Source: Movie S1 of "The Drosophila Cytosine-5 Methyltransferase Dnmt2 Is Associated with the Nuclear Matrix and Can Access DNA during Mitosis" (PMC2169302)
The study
Dnmt2 resembles DNA methyltransferases but also methylates tRNA, and where it sits in the cell was disputed. The authors use antibodies, cell fractionation and tagged proteins in flies to study where Dnmt2 is found in different tissues and cell cycle stages.

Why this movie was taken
EGFP-tagged Dnmt2 expressed from its own genomic sequence was too weak to see directly in living embryos, so they made flies expressing Dnmt2-EGFP from the ubiquitin promoter (pUbq-Dnmt2-EGFP) and crossed them to flies carrying His2Av-mRFP1. The movie shows one living, untreated early embryo during nuclear division cycles 10-11, when nuclei share a common (syncytial) cytoplasm. Green is Dnmt2-EGFP; red is the histone variant His2Av-mRFP1, a chromatin marker used to follow the nuclear divisions. Single merged panel, dual-wavelength confocal time-lapse, one frame per minute, 23 frames (about 22 min). No clock or scale bar is visible in the two frames checked; the caption refers to Fig. 5A for scale (10 µm bar there).

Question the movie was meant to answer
Where is Dnmt2-EGFP relative to the chromatin through the nuclear division cycle, and does its distribution change over time?

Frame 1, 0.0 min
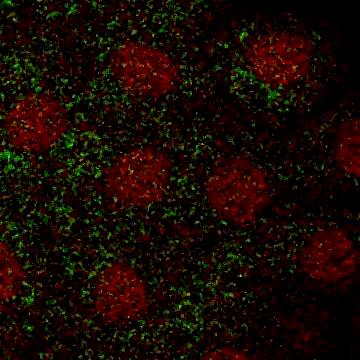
The embryo is a syncytium: its nuclei share one cytoplasm and divide almost in step, about every ten minutes at cycles 10-11, alternating S phase and mitosis with essentially no gap phases. Maternally loaded proteins and RNAs drive these cycles. In Drosophila syncytial embryos generally, the nuclear envelope opens near the spindle poles in mitosis but largely persists around the spindle, so a protein's access to chromatin can change within minutes. His2Av-mRFP1 reports chromatin state. Dnmt2-EGFP, driven by the ubiquitin promoter, reports where the enzyme is, which matters because a tRNA substrate could be met in the cytoplasm, whereas DNA would require access to chromatin.

The nuclei are now in interphase: His2Av fills broad, rounded, well-separated territories with no condensed chromosomes or metaphase plates, and neighbours look alike, as expected of near-synchronous cycling. Most Dnmt2 lies in the cytoplasm between and around them, in patches that sometimes abut the nuclear border, while the nuclei hold only sparse specks. The intact envelope probably limits its entry, although cytoplasmic retention or active export would look the same. The signal is weak and noisy, so a small nuclear pool cannot be excluded, nor can the grains be taken as real particles.

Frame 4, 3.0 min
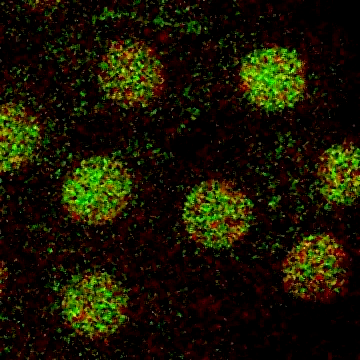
Dnmt2 moves into every nucleus in view within a single minute. The nuclei still hold about a fifth of the cytoplasmic level at 2 min, but by 3 min Dnmt2 fills them roughly tenfold above the depleted cytoplasm. Such a simultaneous switch points to a cell-cycle cue. The nuclear gain is much larger than the visible cytoplasmic loss: Dnmt2 in this optical section triples, so nuclei probably also draw on cytoplasm above and below it.

The nuclei had swelled by about a tenth over the first two minutes, as expected during S phase, while the whole array drifted away from the embryo's margin and slowed. His2Av shows no metaphase plates yet, so this is probably prophase. Mitotic kinase activity may be opening pores or envelope. In other work on cycle 11 embryos, tubulin floods the nucleus within about 20 s at envelope breakdown (PMC4331435), and free tubulin accumulates there above the cytoplasm (PMC6261614). Dnmt2 may likewise be retained inside, imported, or no longer exported, and exclusion by organelles could contribute.

Inside nuclei, Dnmt2 neither follows nor consistently avoids His2Av-rich spots. This shows access to the chromatin compartment, not DNA binding or methylation.

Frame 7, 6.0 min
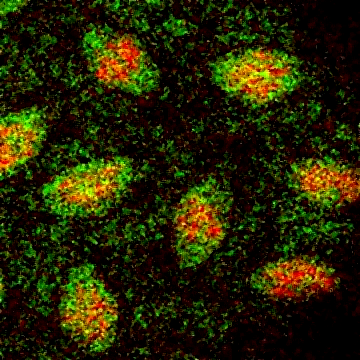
The embryo has gone through metaphase and is apparently entering anaphase, with Dnmt2 filling the whole spindle region rather than gathering on chromosomes. At 4 min the condensed chromosomes, marked by His2Av, are drawing into bands, and by 5 min they form plates with Dnmt2 in a lobe on either side, where the half-spindles should lie. Dnmt2 is not cleared from the plates: its signal over them is only about a fifth weaker than in the lobes, though signal from above or below the plate could add to it. By 6 min most of these domains are elongated and His2Av spreads along their long axis, as expected when sister chromatids start to part, and Dnmt2 is then nearly as strong over chromatin as beside it. Two separate sets are not yet resolved.

The plates form so soon after Dnmt2's entry that 3 min was probably prophase or prometaphase. Preferential chromatin binding is now a weaker explanation for the enrichment. Dnmt2 may bind microtubules or a spindle matrix, or be held with other soluble proteins where organelles are excluded; neither tubulin nor membrane is labelled. Enclosure by the old envelope alone is less likely, since in other, colchicine-arrested embryos even very large dextrans met no diffusion barrier around the matrix (PMC6261614). Cytoplasmic Dnmt2 also recovers, suggesting exchange, although focus could contribute.

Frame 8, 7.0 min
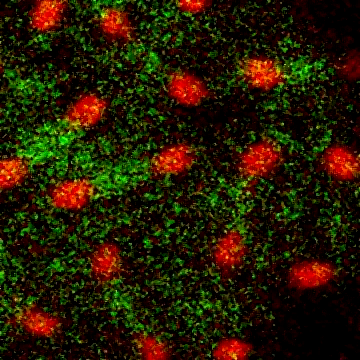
The embryo has completed chromosome separation and its nuclei are in telophase, with the spindle-region enrichment of Dnmt2 gone from the chromatin. In one minute each spindle has given way to two compact His2Av masses, roughly doubling the number in view and supporting the earlier anaphase reading. Dnmt2 over this dense chromatin has fallen about fourfold, to roughly the level of the nearby cytoplasm, so it does not ride on the chromosomes in bulk, but it is not shut out of them either.

Dnmt2 persists in diffuse patches between several sister pairs, where the central spindle should lie. Midzone microtubules or spindle matrix may retain it, or it may be a soluble pool among remnants of the old spindle envelope. The cytoplasm brightens only slightly while total Dnmt2 in the section drops, so part of the released pool has probably spread to other depths or left the focal plane. The dense chromatin and newly forming envelope do not yet produce the strong exclusion of interphase.

The telophase figures also seem shifted toward the embryo's margin, where the spindles can be matched to their sister pairs.

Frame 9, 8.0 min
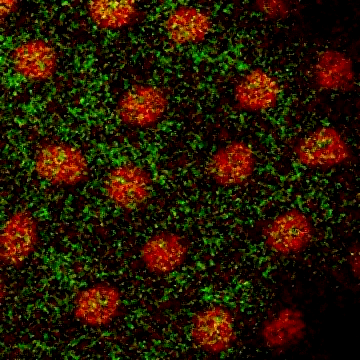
The daughter nuclei are leaving mitosis, and Dnmt2 enters them again while its spindle-midzone pattern disappears. Within a minute each compact telophase mass has become a larger, rounder nucleus with dimmer, mottled His2Av, as expected when chromosomes decondense and the new envelope expands by import. S phase probably starts almost at once, since these cycles lack G1.

Dnmt2 inside most of these nuclei is now about one and a half times the level in nearby cytoplasm, and strongest toward their centres. The nuclei have grown while their Dnmt2 concentration held or rose, so trapping at telophase alone, which growth would dilute, does not explain it; brief import through the new pores or leakage through an unfinished envelope would. Bleed-through of His2Av is unlikely, because a bright nucleus at the embryo's margin shows almost no Dnmt2. The patches between sisters have dispersed into a more even cytoplasmic pool, as expected when the spindle disassembles.

The whole nuclear array has meanwhile moved toward the margin by about one and a half nuclear diameters, with its spacing largely kept. The margin itself does not move with it, so this is not simple stage movement. In other syncytial embryos, nuclei move collectively after anaphase (PMC3813724), although rolling of this curved embryo could look similar.

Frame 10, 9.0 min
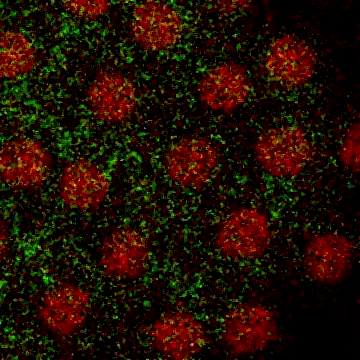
The new nuclei are settling into interphase, probably S phase, and are beginning to clear Dnmt2. Each has grown by about a sixth in diameter while its His2Av has become dimmer and more evenly spread, as expected when chromatin keeps loosening and import inflates the nucleus. Bleaching or a focus change may add to the dimming, since cytoplasmic Dnmt2 is fainter too.

Dnmt2 inside nuclei has more than halved and now roughly equals the nearby cytoplasm, so the excess at 8 min has gone but exclusion has not returned. The central patches have mostly faded, though specks persist. This favours a short-lived nuclear pool being diluted or exported over one that keeps growing by import.

The whole nuclear array has reversed and moved back from the embryo's margin by nearly one nuclear diameter, again keeping its spacing. The margin does not follow the nuclei, so stage movement is unlikely. A swing out and back within two minutes resembles the collective 'breathing' displacements described after anaphase in other syncytial embryos (PMC3813724), but rolling of the embryo cannot be excluded.

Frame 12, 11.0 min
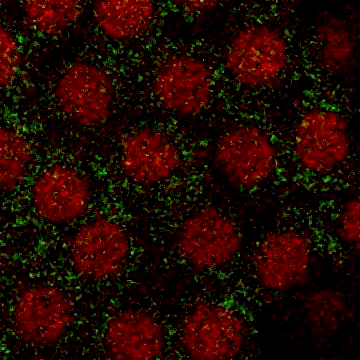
The nuclei re-establish exclusion of Dnmt2 as interphase, probably S phase, continues. Their Dnmt2 level falls from about equal to the nearby cytoplasm at 9 min to about a third at 10 min and a quarter at 11 min, so clearing a nucleus takes some three minutes after telophase, much longer than the sudden entry at mitosis. The nuclei have swelled by about an eighth in diameter, with His2Av finely mottled and no sign of condensing chromosomes. That growth would dilute Dnmt2 only about one and a half fold, less than the threefold fall relative to cytoplasm, so export or loss from nuclei is probably also at work. Cytoplasmic Dnmt2 has dimmed and become patchier too, so bleaching or focus contributes, and faint signal may be underestimated. Patches often sit beside nuclei, leaving poorly labelled gaps that could be yolk or organelles.

The drift away from the embryo's margin continues but slows strongly between 10 and 11 min. It is not rigid: between 9 and 10 min, nuclei nearer the margin tend to travel further than those deeper in the array, closing some gaps between them. This favours cytoplasmic flow with nuclear respacing, although rolling of the curved embryo could contribute, as faint nuclei are appearing at the margin.

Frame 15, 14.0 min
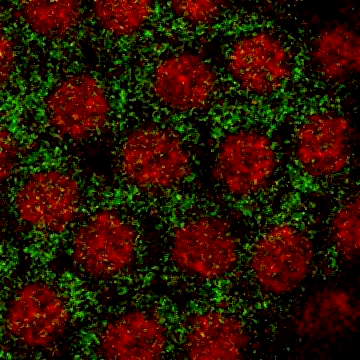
The nuclei are in late interphase and still shut Dnmt2 out as they approach the next mitosis. They have swelled by only about a twentieth in diameter, so nuclear growth has nearly stopped, and by 13-14 min their His2Av is coarser, with bright clumps and dark gaps. This suggests late S phase or the first condensation, although no separate chromosomes are visible.

Cytoplasmic Dnmt2 brightens more than twofold until it forms a near-continuous meshwork around the nuclei, while only specks lie inside them, at about a fifth of the cytoplasmic level. Bleaching therefore cannot have caused the dimming seen at 9-11 min by itself. Faint nuclei at the embryo's margin brighten too, so cortex moving into the focal plane probably explains much of the recovery; new synthesis or cytoplasmic redistribution could add to it. Because nuclear Dnmt2 stays a small, constant fraction, the envelope or active export still appears to hold the bulk back. Dnmt2-poor pockets persist between nuclei, consistent with yolk or organelles.

The shared drift has ended: neighbours now make small moves in different directions, as expected if they are respacing.

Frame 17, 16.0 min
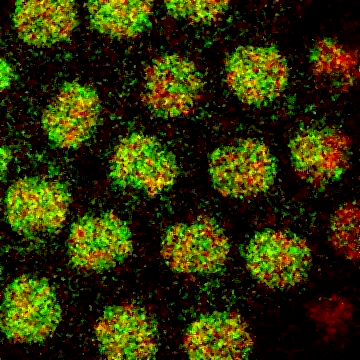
The embryo is entering its next mitosis, and Dnmt2 floods the nuclei for a second time. At 15 min they still hold about a quarter of the cytoplasmic level, with His2Av gathering into coarser clumps; by 16 min Dnmt2 fills nearly all of them and the cytoplasm is depleted. This comes 13 min after the first entry, about one nuclear cycle, so the switch repeats and is probably set by rising mitotic kinase activity. The visible gain and loss do not match: Dnmt2 in this optical section nearly triples within the minute, far too fast for new synthesis. The nuclei probably also collect it from cytoplasm above and below, though suppressed faint cytoplasmic signal could exaggerate the gain.

The nuclei remain rounded, and no metaphase plates have formed, so entry precedes chromosome alignment, probably in prophase or prometaphase. Inside them Dnmt2 is spread without clear preference for, or avoidance of, His2Av-rich spots. Retention, import or lost export could each build the excess over the cytoplasm.

Nuclei at the embryo's margin are only partly filled, and the faintest shows almost no Dnmt2. They may lag slightly in a mitotic wave, but the curved edge leaving the focal plane could produce the same gradient.

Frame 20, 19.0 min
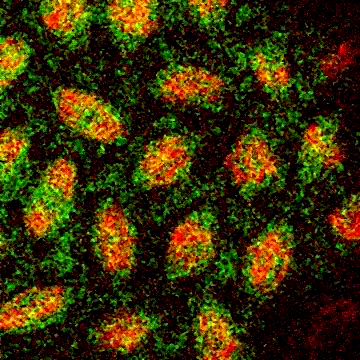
The embryo goes from prophase-like nuclei to anaphase in three minutes, repeating the first mitosis almost minute for minute. His2Av condenses into bands at 17 min and compact plates at 18 min, with Dnmt2 filling the half-spindle regions on either side and only about a tenth weaker over the plates themselves. By 19 min most chromatin is stretched perpendicular to its earlier plate, as expected when sister chromatids move poleward. In at least one spindle the two sister sets are already resolved, and others are starting to split.

The chromosomes advance into the former Dnmt2 lobes, while Dnmt2 remains between the resolved sisters and around other anaphase figures, now about equal over and beside chromatin. It therefore behaves like a spindle-region protein rather than chromosome cargo, although microtubule or matrix binding and enclosure by the old envelope remain indistinguishable. Cytoplasmic Dnmt2 roughly doubles from its low at 16 min as the nuclear excess falls, while the total in the section holds, suggesting release through the opened envelope.

Near the embryo's margin, one nucleus still shows a plate-like band between Dnmt2 lobes, consistent with a mitotic wave lagging by up to a minute, though spindle tilt could contribute. The faintest marginal nucleus condenses into a compact figure at 17 min with the rest yet shows no Dnmt2, so its lack of signal at 16 min was probably depth or focus rather than lag.

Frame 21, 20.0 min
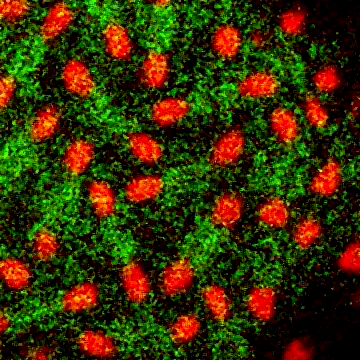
The embryo has finished its second chromosome segregation and is in telophase, with Dnmt2 again left behind. Within a minute the anaphase figures have become well-separated, compact His2Av masses, nearly doubling the number in view. Dnmt2 over this dense chromatin has roughly halved and sits slightly below the nearby cytoplasm, so its loss from the chromosome region repeats with each division without becoming the strong exclusion of interphase.

Dnmt2 patches lie midway between several sister pairs, along the former spindle axes, as at 7 min. The repeat makes chance cytoplasmic clumping unlikely, but midzone binding and enclosure by old envelope remnants still look alike. The surrounding cytoplasm brightens sharply as the spindle-region excess disappears, while total Dnmt2 in the section hardly changes, which supports dispersal of the existing pool rather than new synthesis.

The plate-like figure near the margin has also given way to compact masses, so any mitotic lag there is probably under a minute. Telophases at 7 and 20 min put this cycle at about 13 minutes, longer than the nine to ten reported for cycles up to cycle 10 (PMC3616919), as expected if cycles lengthen here, although temperature could also slow it.

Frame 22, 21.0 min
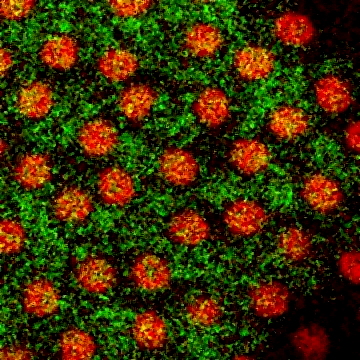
The daughter nuclei are leaving mitosis, and Dnmt2 again enters them as they re-form, repeating the 7-8 min transition. Within a minute the oval telophase masses have become rounder and about a sixth wider, and their His2Av has turned mottled and dimmer, as expected when chromatin decondenses and the rebuilt envelope begins import. The nuclei are also more evenly spaced, probably pushed apart by microtubules from neighbouring asters, as known from other work on syncytial embryos.

Dnmt2 has largely lost its patches between sisters and is spread more evenly through the cytoplasm, so its spindle-region pattern again ends with spindle disassembly. Inside most nuclei it has risen from slightly below to about a third above the nearby cytoplasm, strongest toward their centres. Because the nuclei grew as this happened, their Dnmt2 content increased, which favours brief import or a leaky new envelope over cytoplasm merely trapped at telophase. The recurrence makes it a regular feature of nuclear reassembly rather than chance specks. Nuclei at the embryo's margin, where cytoplasmic Dnmt2 is also faint, show little, so imaging depth affects the level, but cytoplasm above or below cannot easily produce an excess over the surrounding cytoplasm.

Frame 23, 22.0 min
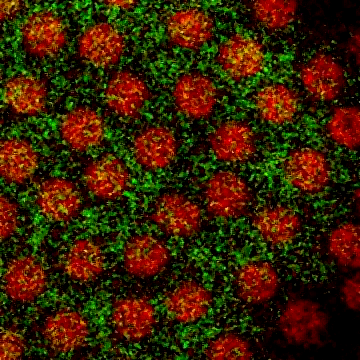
The daughter nuclei are growing into interphase, probably S phase, and are starting to clear Dnmt2, as at 9 min. Each nucleus is rounder and about a seventh wider, with dimmer, finer His2Av texture, as expected when import swells the nucleus and spreads its chromatin. Dnmt2 inside nuclei has nearly halved, from above the nearby cytoplasm to slightly below it, and the central patches have mostly faded. This is not yet the strong exclusion seen in mid interphase, and the movie ends before it could return. The repeat favours a short-lived nuclear pool of reassembly, although cytoplasmic Dnmt2 dims too, so focus or bleaching probably contributes.

The array has shifted by nearly half a nuclear diameter, with neighbours moving unequally. A larger shift came two minutes after the first telophase, so such movement is probably tied to mitotic exit. In other embryos, nuclei move collectively after anaphase (PMC3813724); cortical contraction could drive this and also explain the dimming by changing the depth imaged.

Across two divisions, Dnmt2 floods nuclei before metaphase, occupies the spindle region, disperses at telophase and briefly re-enters new nuclei; the one complete interphase shows it then being cleared over about three minutes. Bulk chromosome binding is not supported; sparse binding cannot be excluded.

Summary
The syncytial nuclei divide nearly in step, and Dnmt2-EGFP changes place with each stage of their cycle. In established interphase (0-2 and 10-15 min), nuclei with dispersed His2Av hold only about a fifth to a third of the cytoplasmic Dnmt2 level. At 3 and 16 min, before chromosomes align, Dnmt2 enters most nuclei within about a minute and greatly exceeds the surrounding cytoplasm, probably as mitotic kinases alter the nuclear envelope or transport. At metaphase (5 and 18 min), it fills the regions on either side of the chromosome plates, where the half-spindles should lie, and is only slightly weaker over the plates. It stays in the spindle region as chromatids part (6 and 19 min), then falls to about the cytoplasmic level over telophase chromatin while patches remain between sister masses (7 and 20 min). As daughter nuclei re-form (8 and 21 min), the patches disperse and Dnmt2 briefly rises above the cytoplasm inside the new nuclei. After the first division it is cleared by 10-11 min; after the second, clearing has only begun at 22 min. Two mitoses, 13 minutes apart, repeat this sequence. The switches are too fast for new synthesis, although the nuclear gain at entry exceeds the cytoplasmic loss in view, so other depths probably contribute.

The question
Dnmt2-EGFP is mainly cytoplasmic in established interphase, enters the chromatin compartment at mitotic entry (3 and 16 min), occupies the spindle region including the plates through metaphase and anaphase (5-6 and 18-19 min), loses its enrichment at telophase (7 and 20 min) and re-enters new nuclei for a minute or two (8-9 and 21-22 min). The movie answers clearly that its distribution changes with the cycle. It answers only partly where Dnmt2 sits relative to chromatin: before alignment it neither follows nor avoids dense chromatin and at metaphase it is slightly weaker there, so bulk loading on chromosomes is not supported, but noise and limited resolution could hide sparse binding. It cannot show methylation, and the ubiquitin-driven, tagged protein may not match endogenous Dnmt2 exactly.

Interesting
First, Dnmt2 builds up above its cytoplasmic level in nuclei and spindles, as free tubulin does in other embryos, where the spindle matrix is proposed to hold it (PMC6261614). Retention, import or exclusion by organelles could explain it here. The enrichment is clear, its cause is not. EGFP alone or inert dextran would test passive partitioning; FRAP, tubulin and envelope markers, with acute microtubule depolymerisation, would test the rest and show what holds the telophase patches.

Second, new nuclei gain Dnmt2 in the minute after telophase and lose it over about two minutes, faster than swelling alone would dilute it. I am fairly confident of the pattern, but not of import or export as its cause. Faster imaging with an import reporter, and inhibitors of nuclear export, could separate transport from a leaky new envelope.

Third, after the first anaphase the nuclear array moves about one and a half nuclear diameters toward the embryo's margin by 8 min, then swings back over three minutes, while the margin stays nearly still. Collective post-anaphase movements are known (PMC3813724), but rolling of the embryo remains possible; a smaller shift at 22 min is consistent. Imaging myosin and yolk in a wider field, with Rho kinase inhibition, would test this.

